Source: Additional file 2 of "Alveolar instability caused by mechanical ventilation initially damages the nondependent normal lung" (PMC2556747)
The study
The authors ventilate anaesthetised, paralysed, open-chest adult Sprague-Dawley rats with high inspiratory pressure for up to 90 min and film alveoli just under the lung surface. They compare the uppermost (nondependent) with the lowermost (dependent) lung, and low with high positive end-expiratory pressure (PEEP, the airway pressure kept at the end of each breath out).

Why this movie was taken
It represents the nondependent, low-PEEP group 60 min after the high-pressure ventilation began (control pressure 45 cmH2O, PEEP 3 cmH2O, 20 breaths/min). It is a single-panel colour video through an epi-illuminated in vivo microscope, with no fluorescent marker described. A coverslip ring holds the lung surface by gentle suction. Final magnification was 130x; full fields measured 1.22 x 10^6 square µm and were filmed through five breaths. No clock or scale bar is visible in the frames supplied, and the frame interval is not stated.

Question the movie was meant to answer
How do the size, shape and number of visible alveoli behave through the breathing cycle in this lung region under this ventilation?

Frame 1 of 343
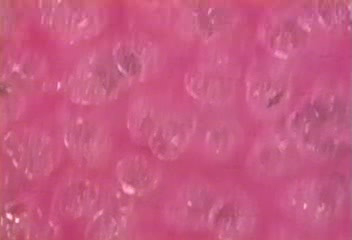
These are subpleural alveoli, air sacs under the thin pleura of a living rat lung. Each is lined by flat type I cells for gas exchange and by type II cells that secrete surfactant, with capillaries running in the shared walls. Surfactant lowers surface tension most as an alveolus shrinks, so in healthy lung alveoli stay open at end-expiration, packed wall to wall, and change size little during a breath. Swings to 45 cmH2O can strain the epithelium and endothelium, let plasma leak in and disable surfactant, while a PEEP of 3 gives little support against collapse. The movie asks whether, after 60 min of this, uppermost alveoli still hold their size and number through each breath.

At this moment many alveoli contain air: reflected light picks out rounded outlines with bright rims where gas meets wet tissue. They are not tightly packed, however. Single alveoli and small clusters sit apart, separated by broad, featureless, blood-tinted tissue far wider than a normal septum. Those areas probably hold collapsed or fluid-filled alveoli, though thickened interstitium or air spaces lying out of focus could look similar. The breath phase is unknown, so one frame cannot show whether these regions are permanently airless or will reopen with inflation.

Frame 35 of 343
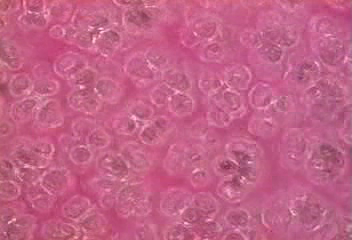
The lung reopens air spaces abruptly here, probably as a high-pressure inspiration begins. At first the tissue slides and settles, then holds still with the same few alveoli and clusters widely separated, as expected late in expiration. Within about six frames, many more rounded outlines appear in the formerly featureless tissue. Landmarks stay roughly in place, so sideways sliding does not explain the gain: a lone alveolus becomes part of a cluster, and neighbours now meet along shared septa.

Much of the tissue between alveoli was therefore probably collapsed rather than permanently airless. With weak surfactant and little PEEP, surface tension could close these spaces until airway pressure forces them open, straining the epithelium at each reopening. A shift in depth or focus could also reveal extra alveoli, and blocky compression blurs individual outlines. Some broad gaps remain, and only the next deflation can show whether the newly visible alveoli close again.

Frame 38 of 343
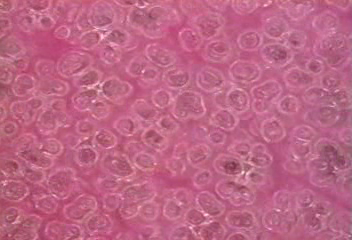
The lung is still recruiting air spaces, but the surge is slowing. Most of the gain comes in the first frame or two, and by the last step the pattern is nearly steady. Small alveoli appear in tissue that had looked airless, including one that goes from a faint patch to a complete ring, while several indistinct clusters resolve into separate alveoli. Compression sharpening exaggerates some of this, but not the narrowing of the gaps.

The staggered opening suggests that each unit has its own threshold pressure, probably set by local surfactant function and by liquid blocking its small airway. Once open, an alveolus can pull on its neighbours' walls and help them open. Alveoli that were already open enlarge unevenly, and the one beside the broadest central gap hardly changes. That gap stays airless, perhaps flooded or needing more pressure. The shared septa I described earlier apply only to some clusters: many alveoli remain rounded and separated by tissue, unlike tightly packed healthy lung.

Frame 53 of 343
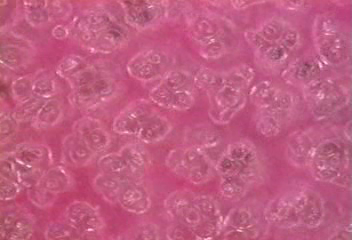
The lung is now derecruiting, probably because expiration has begun. Open alveoli first hold nearly steady with sharp rims, an inspiratory plateau. Then, within a few frames, many separate rings are lost and the survivors draw into compact, lobed clusters. Landmarks remain: the group around the bright-walled junction contracts into one mass of small, crowded rings, while the lone alveolus near the upper margin persists. The airless tissue between clusters widens and looks bloodier, consistent with capillaries refilling as airway pressure falls.

This answers the question left at inflation: many newly visible alveoli do not stay open. That supports cyclic collapse and reopening, though retreat from the focal plane could account for some loss. PEEP of 3 probably cannot oppose surface tension where surfactant is impaired. Within clusters, the small rings may be shrunken alveoli, folded walls or liquid menisci. Neighbouring units close together, perhaps because they share an airway or lose each other's wall tension.

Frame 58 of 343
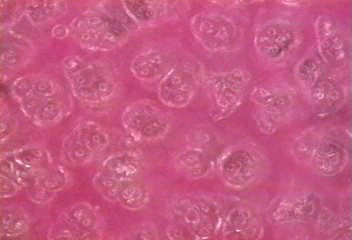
The lung is still deflating, and the remaining air spaces are rounding up as well as shrinking. Several lobed clusters lose outlying units over two or three frames, then nearly stop changing. The dark-centred cluster beside the central gap sheds its lower lobe and becomes almost circular, and the cluster near the upper right margin also rounds. The paired cluster in the middle draws in, while fainter units beside the central gap lose their outer rims, widening the airless tissue.

Falling wall tension probably lets surface tension pull each remaining gas pocket toward its smallest area, with liquid filling corners or folded septa closing them. Smooth outlines around several small rings therefore suggest shared air spaces, such as alveoli around a duct, so the rings may not each be one alveolus. Deflation is uneven: the left-hand clusters and the lone alveolus change little, and a triangular cluster shrinks without rounding. Loss of focus could explain the fading rims, but less easily the rounding of sharp ones.

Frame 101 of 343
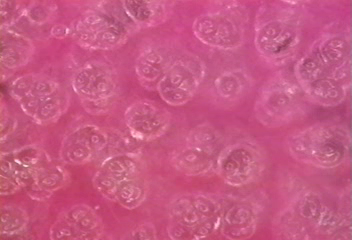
The lung finishes deflating and settles toward an end-expiratory resting state. The last abrupt losses come early: by about frame 62 the triangular cluster draws into one small round unit, its irregular neighbour softens into a smooth oval with one main inner ring, and the left-hand paired cluster loses its upper lobe. Near the right edge, separate groups draw into one mass. The triangular cluster rounds later than its neighbours, so it was probably slower to empty.

Most clusters then keep their outlines and neighbours, so at a PEEP of 3 their gas pockets appear to be balanced by septal recoil and surface tension. The small round unit is an exception: its rim creeps inward until about frame 95, reducing its outlined area by roughly a quarter after frame 66. Fast collapse is therefore followed here by a slower loss, perhaps as gas drains through a narrow or wet airway, or as the unit withdraws from the pleura.

Fewer units remain in view than at inflation, but most that remain are stable. The faint units may have sunk below focus, though sharp neighbours rule out a whole-field shift. Some inner rings may be lamp reflections from curved air-liquid surfaces, so counting them is uncertain.

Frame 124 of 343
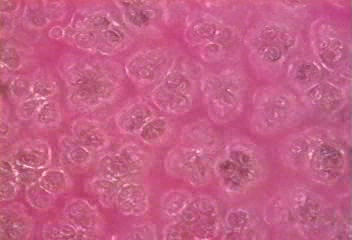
The lung holds its end-expiratory state until about frame 120, then reopens abruptly within four frames, as a second high-pressure breath probably arrives. The small faint unit left by the triangular cluster swells into a tall oval with several compartments, the rounded cluster left of centre spreads into a broad rosette, and a compact central cluster becomes two bodies. The lone alveolus near the upper margin again barely changes.

Units that closed earlier regain air at the same sites, which supports cyclic recruitment over permanent flooding there. If the two inflations, about 90 frames apart, mark one 3-second breath, this opening takes roughly 0.1 s, consistent with threshold pressures being exceeded and stressing the epithelium. The dark-centred cluster loses its smooth outline and becomes lobed, supporting several alveoli beneath a shared boundary, perhaps with refolded septa or liquid menisci. Airless tissue narrows to bands but persists. Compression obscures fine walls, and depth shifts could add to the apparent gain.

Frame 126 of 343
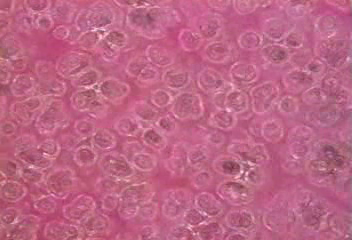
The lung is still inflating, and opening now breaks clusters into separate alveoli instead of simply enlarging them. Left of centre, the rosette divides into four lobes around a bright junction, and the dark-centred cluster splits the same way. The tall oval and the two central bodies become groups of rounded units. Rising pressure probably stretches and unfolds septa, clears liquid from between neighbours and draws them apart around a shared duct, which strengthens the earlier idea of alveoli beneath a common boundary.

Part of the gain in visible alveoli is therefore subdivision, but not all: a faint new ring appears in the central gap, and others appear beside the small lone alveolus, which hardly changes. Opening remains uneven: groups toward the right edge stay poorly divided, and some bloody tissue persists, perhaps flooded or still collapsed. Blocky compression hides each unit's exact opening time, while movement in depth could contribute to the new outlines.

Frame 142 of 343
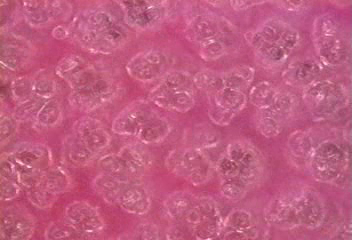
The lung completes its second inflation, holds it briefly, then derecruits. By about frame 131 the new ring in the central gap is complete. The lower-right group has also divided into separate alveoli, so it was slower to open and not resistant. Alveoli then barely change until rims soften near frame 137, so the available pressure has probably opened what it can; one narrow bloody band beside the central gap never fills. The field still pales slightly through this hold, consistent with sustained pressure squeezing blood from septal capillaries.

Within about five frames, roughly 0.15 s at the rate estimated earlier, neighbouring alveoli draw back into shared, lobed outlines. The lower-right group, last to open, has already merged at frame 138 while most alveoli elsewhere are still separate. The left-hand rosette and the dark-centred group then become compact masses, the central ring disappears, and broad bloody tissue returns. Falling pressure probably lets surface tension and septal recoil fold alveoli around their ducts, while others empty or sink from focus. Repetition across two breaths strengthens the case for cyclic recruitment. The small lone alveolus stays nearly unchanged, perhaps stiff or poorly connected to the airway.

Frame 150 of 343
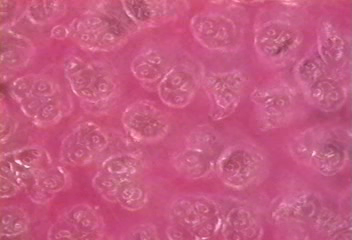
The lung is still derecruiting, and the second expiration follows nearly the same local sequence as the first. The dark-centred cluster again loses its lower lobe within about four frames and becomes almost circular, while the middle pair and the upper central cluster draw into smooth ovals. The triangular cluster again lags, narrowing as its large lower ring folds away but keeping its corners. Its right-hand neighbour loses separate rims, and its lower part is still fading at the end.

This repeated order suggests that each unit's closing is set by lasting local properties, probably surfactant function, liquid load, septal support and airway connection, and is not random. Small rings sharpen inside many clusters as these round up, so some are probably menisci or lamp reflections from curved liquid linings, which weakens their use as alveolar counts. Retreat from focus could explain the fading neighbour, but less readily the sharp-edged rounding.

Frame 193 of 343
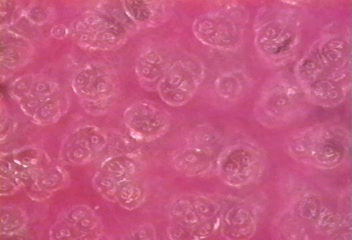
The lung finishes its second deflation within about seven frames, then rests at end-expiration in nearly the same state as after the first breath. The triangular cluster, which still had corners, rounds into the same small unit. Its neighbour again becomes a smooth oval with one main inner ring, the left-hand paired cluster loses its upper lobe, and the groups near the right edge merge into one mass.

Most clusters change little afterward, for roughly a second at the estimated rate. The small round unit again shrinks slowly, losing about a third of its outlined area between frames 156 and 190 while a neighbour keeps its width. In most units closure therefore seems to follow the fall in pressure quickly, but this one goes on losing gas, or withdrawing, during the pause, perhaps because its airway or liquid lining resists flow. Because the same gas pockets remain, the loss is probably a reversible, site-specific derecruitment, with no obvious extra loss from breath to breath.

Behind the middle pair, a fainter curved outline becomes clearer, probably a deeper air space overlapping the sharp one. Some "lost" alveoli may thus have sunk below focus and still hold gas.

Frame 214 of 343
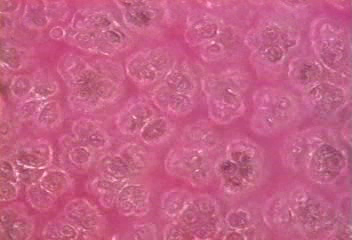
The lung rests at end-expiration until about frame 210, then reopens for a third time by frame 214. The first hint comes near frame 211, when glints on the oval neighbour and the compact central cluster fade while most outlines hold, so gas-liquid surfaces probably begin to flatten or tilt before septa visibly separate. Within the next three frames the faint round unit becomes a tall, compartmented oval, the left-of-centre cluster spreads into a rosette, the central cluster becomes two bodies, and the dark-centred cluster turns lobed.

These openings recur about 90 frames apart at the same sites, which supports one breath per cycle and recruitment that is driven by pressure and set by local properties. The long quiet phase followed by a sudden gain fits threshold opening better than gradual filling. Bloody bands narrow but persist, so opening is still incomplete. The small lone alveolus loses its inner ring without enlarging, which favours a reflection over a second air space. Movement in depth could still add to the gain.

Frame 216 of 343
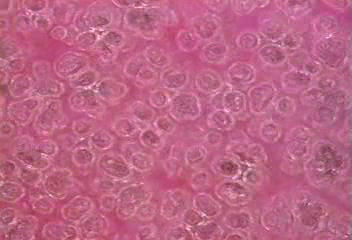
The lung's third inflation again divides clusters into separate alveoli, at the same stage as the second breath and about 90 frames later. Within one frame the rosette parts into lobes around its bright junction, the middle pair divides into several small units and the tall oval splits. In the next, rims become complete and the dark-centred cluster separates further. The groups toward the lower right still lag.

The broad, faint cluster beside the central gap loses its shared outline as smaller, separate rings replace it, and a new ring completes in the gap above. The count therefore rises partly because a shared gas space divides, probably as septa unfold and liquid bridges break, so more rings do not mean equally more recruited alveoli.

Tissue between alveoli also turns paler, consistent with high alveolar pressure squeezing blood from septal capillaries, though air opening just beneath could lighten it too. The small lone alveolus changes shape slightly but does not clearly enlarge.

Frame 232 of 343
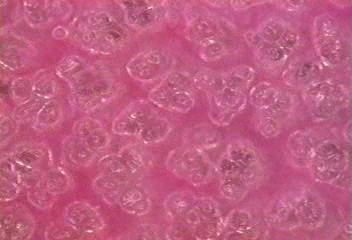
The lung completes its third inflation, holds it briefly, then derecruits about 90 frames after the previous collapse. By frame 221 the lagging groups toward the right have divided into separate alveoli. Little changes until rims soften near frame 227, and most of the loss follows within about five frames. The lower-right group again merges first, by frame 228.

Some alveoli appear to be folded back into a neighbouring group and not simply lost. Beside the triangular cluster, a small ring first fuses with the indented alveolus above it; the large round alveolus below then shrinks, moves upward and becomes the lower lobe of one shared outline. Recoiling septa and surface tension probably draw these units toward a common duct, so a falling count overstates true closure. Broad bloody tissue nevertheless reappears, which supports real loss of air, although sinking from focus remains possible.

If 90 frames mark one 3-second breath, these units stay well expanded for only about half a second. That need not starve the blood of oxygen: in a related rat study, arterial oxygen did not fall despite marked alveolar instability (PMC2206429). The small lone alveolus persists, and its inner ring brightens only briefly, near frames 228-230, as a reflection would.

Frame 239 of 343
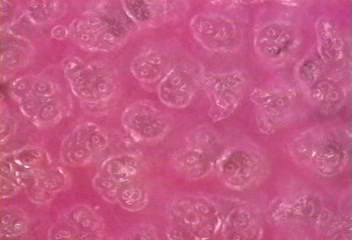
The lung is still derecruiting, and the third expiration repeats the local order of the first two. By about frame 237 the dark-centred cluster has drawn in its lower lobe and become almost circular. The upper central cluster and the two-lobed cluster left of centre each merge into one smooth oval, and the faint units beside the central gap lose their outer rims. Change then slows in most clusters.

The triangular cluster and its right-hand neighbour lag again, and here the route to closure is clearer. The neighbour's rounded upper alveolus flattens into a jagged edge, and both clusters keep corners with straight or inward-curving sides. Septa there probably buckle while elastic fibres and adjoining tissue still hold the corners, so surface tension has not yet rounded the outline. Folding may therefore precede rounding in these units, though unequal emptying or tilting out of focus could also contribute. A third matching sequence further supports lasting local mechanical differences over random closure.

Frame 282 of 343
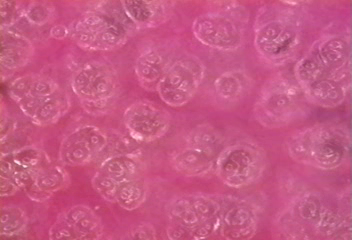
The lung finishes the fast part of its third deflation by about frame 246, then rests at end-expiration. The triangular cluster rounds into the same small unit and its neighbour into a faint oval, so in these two units buckled corners do precede rounding, as I suggested. Surface tension probably wins once the septa holding those corners slacken.

The jagged group toward the lower right softens too, adding a third example. That group and the oval end up faint while clusters around them stay sharp. Their gas may therefore draw away from the pleura, with folded septa or liquid closing over it, so faintness here need not mean complete loss of air. The small round unit differs: its rim stays traceable while creeping inward, and its outlined area falls by about 30% between frames 246 and 280, roughly 1.1 s. That shrinkage, also seen in both earlier pauses, is hard to blame on focus alone.

Three deflations now reach nearly the same pattern. At a PEEP of 3, fewer alveoli stay visible than at inflation, and most surviving gas pockets are stable. One unit keeps closing slowly in each pause, yet nothing obvious is lost from breath to breath.

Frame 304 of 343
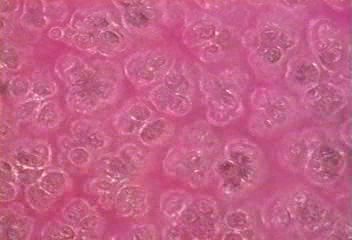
The lung rests at end-expiration until about frame 300, then reopens for a fourth time by frame 304, about 90 frames after the third opening. Glints dim first on the faint oval neighbour and the compact central cluster, as before the third inflation, so gas-liquid surfaces probably tilt or flatten just before septa part.

Within four frames the small round unit again becomes a tall, compartmented oval, the left-of-centre cluster a rosette, and the central cluster two bodies meeting at a septum. The mass near the right edge splits into separate alveoli early, so only the groups below it consistently lag.

The faint oval gains sharp, crowded compartments without clearly widening. Its gas was therefore probably never fully lost and unfolds toward the pleura, although a focus shift could look similar. The round unit clearly expands, which fits true recruitment better. Bloody bands narrow but persist, and the small lone alveolus again barely changes.

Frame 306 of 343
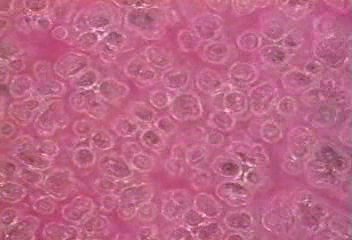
The lung's fourth inflation again divides clusters into separate alveoli, about 90 frames after the same stage of the third. The left-of-centre rosette parts into lobes within one frame, the middle pair becomes several rounded units, and the dark-centred cluster separates.

Bright, star-shaped junctions appear where units part. Clusters near the left edge already have them and lose much of that brightness as their units separate; the upper-left cluster, the rosette and the cluster at upper right gain theirs one or two frames later and still have them at frame 306. Some are therefore brief, perhaps liquid wedged where septa meet that thins or tilts away, while others may be septal meeting points held under tension. The lower-right groups still lag in dividing, but the rest of the field opens almost together, with no consistent sweep from one side to the other, as expected if airway pressure rises everywhere and local thresholds differ.

Beside the central gap, the faint cluster loses its glints and shared outline before small rings form, as expected if a common gas-liquid surface breaks up first, though compression could blur this step. Bloody patches persist, and the small lone alveolus hardly changes size.

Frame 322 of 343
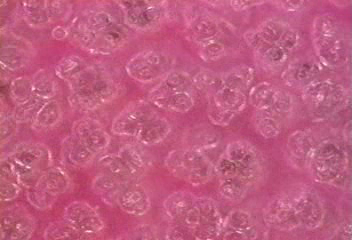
The lung completes its fourth inflation by about frame 311, holds it briefly, then derecruits 90 frames after the previous collapse. Rims soften near frame 317, and by frame 322 separate alveoli have folded into lobed masses surrounded by broad, bloodier tissue. Beside the triangular cluster, the indented alveolus again fuses first with the small ring below it, and the large round one then becomes the shared lower lobe, so the folding route is as repeatable as the opening.

The lower-right group, last to divide, is among the first to merge: by frame 318 it is two broad masses, while many alveoli on the left are still separate. It did the same in the three earlier breaths. A slowly filling unit would be expected to empty late too; opening late and closing early instead suggests that it needs higher pressure to stay open, perhaps from poor surfactant.

Several star-shaped junctions, including the rosette's, persist through the plateau and fade only during collapse, so they probably mark septal meeting points held under tension. The left-edge ones were briefer, so not every bright junction need have the same cause.

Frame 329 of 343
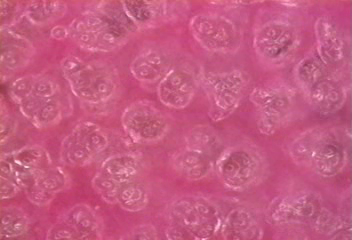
The lung is completing the fast part of its fourth expiration, and gas pockets are again being remodelled in the same order as 90 frames earlier. The dark-centred cluster draws in its lower lobe by about frame 325 and is nearly circular by 327. The upper central pair and the two-lobed cluster left of centre each merge into one smooth outline; change then slows, about 0.2 s after the alveoli had merged.

The triangular cluster and its neighbour lag as before. The neighbour's rounded upper alveolus loses its rim over frames 324 to 327 and leaves a jagged, buckled edge, while the lower-right group also turns angular. Early merging in that group therefore does not mean early rounding, so loss of distension and surface-tension rounding are probably separate steps.

The small rings sharpening inside rounded clusters are similar in size whatever the cluster's size, which favours lamp reflections over alveoli. A pale halo outside the dark-centred cluster may mark deeper gas, so some apparent loss could be withdrawal from the pleura.

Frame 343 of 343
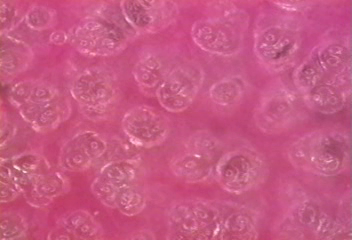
The lung finishes the fast part of its fourth deflation by about frame 336 and enters the end-expiratory pause. The left-hand paired cluster draws its upper lobe in within about four frames, leaving a round body with fine radiating lines, probably septa pleated around a shared duct. A pale fringe becomes visible on its opposite side, so some gas may shift to a deeper compartment. The groups at the right edge merge, and the jagged neighbour again fades to an oval.

The triangular cluster rounds by frame 334 with a clear rim, just as it did at this stage of each earlier pause. The movie ends before it would be expected to finish its slow shrinkage, so its larger final size is no sign of improvement. From frame 337 the whole field slides sideways by about a quarter of an alveolus and blurs briefly; clusters move together, so this is handling or stage movement, not breathing.

Across four deflations, visible alveoli repeatedly fall in number, shrink and round at the same sites. This supports pressure-driven, reversible instability, probably from impaired surfactant with too little PEEP, though folding and depth shifts inflate the apparent loss. This movie alone cannot test PEEP or lung position.

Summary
Alveoli stay open when airway pressure and the pull of neighbouring septa outweigh surface tension, which surfactant normally lowers. In this lung, airless-looking, bloody tissue separates the alveoli, and the balance tips with every breath. Air spaces open or divide into separate alveoli around frames 30–41, 120–131, 210–221 and 300–311, then hold briefly. Rims soften near frames 47, 137, 227 and 317. Within about five frames, neighbours fold into shared masses; most then round up and rest at end-expiration. If 90 frames are one 3-second breath, the main opening and collapse each take 0.1–0.2 s. Most clusters then hold still, but the small round unit left by the triangular cluster keeps shrinking, losing about a third of its outlined area over the next second or so of each full pause. Rests at frames 101, 193 and 282 nearly match, so the instability is reversible, with no obvious breath-to-breath worsening. The movie ends early in the fourth pause, after a small whole-field slide, so that unit's larger final outline is expected.

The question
The movie answers partly. It clearly shows that many visible alveoli are unstable: they enlarge and separate on inspiration (frames 30–41, 120–131, 210–221, 300–311), then shrink, fold together and round on expiration (47–62, 137–157, 227–246, 317–336). Some clusters and the small lone alveolus change little. Visible number rises and falls each breath and recovers at the same sites, supporting cyclic recruitment and derecruitment. How many alveoli truly close is unclear, because folding, retreat from focus and lamp reflections all alter the count. The study's companion movies of normally ventilated, dependent and high-PEEP lung show alveoli packed together through the breath, so the method does not by itself produce this picture. Impaired surfactant and low PEEP are probable causes; in injured mouse lungs, some alveoli likewise derecruit below 5 cmH2O and reopen with pressure (PMC7338482). This single movie cannot test either cause, or lung position.

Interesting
First, several alveoli fold into one smooth gas pocket, as beside the triangular cluster (frames 227–246). Surface tension is expected to pile septa into alveolar corners, opposed by fibres around the duct (PMC6267411), so ducts and alveoli may be remodelled without emptying and surface counts could overstate closure. I am moderately sure; pressure-gated optical coherence tomography could measure gas volume at depth.

Second, opening and closing repeat a fixed local order, and in all four breaths the lower-right group divides last (by about frames 38, 128, 218, 308) yet is among the first to merge (48, 138, 228, 318). Local surfactant or liquid load could raise its threshold pressure. I am confident of the order, but not of the cause. Slow pressure ramps with synchronised airway pressure, before and after local surfactant delivery, would test it.

Third, the small lone alveolus barely changes size through four breaths. It may be stiff, or hold gas trapped behind a liquid plug. I am unsure; breathing pure oxygen should shrink trapped gas by absorption, while a tracer gas or aerosol would reveal an open airway.

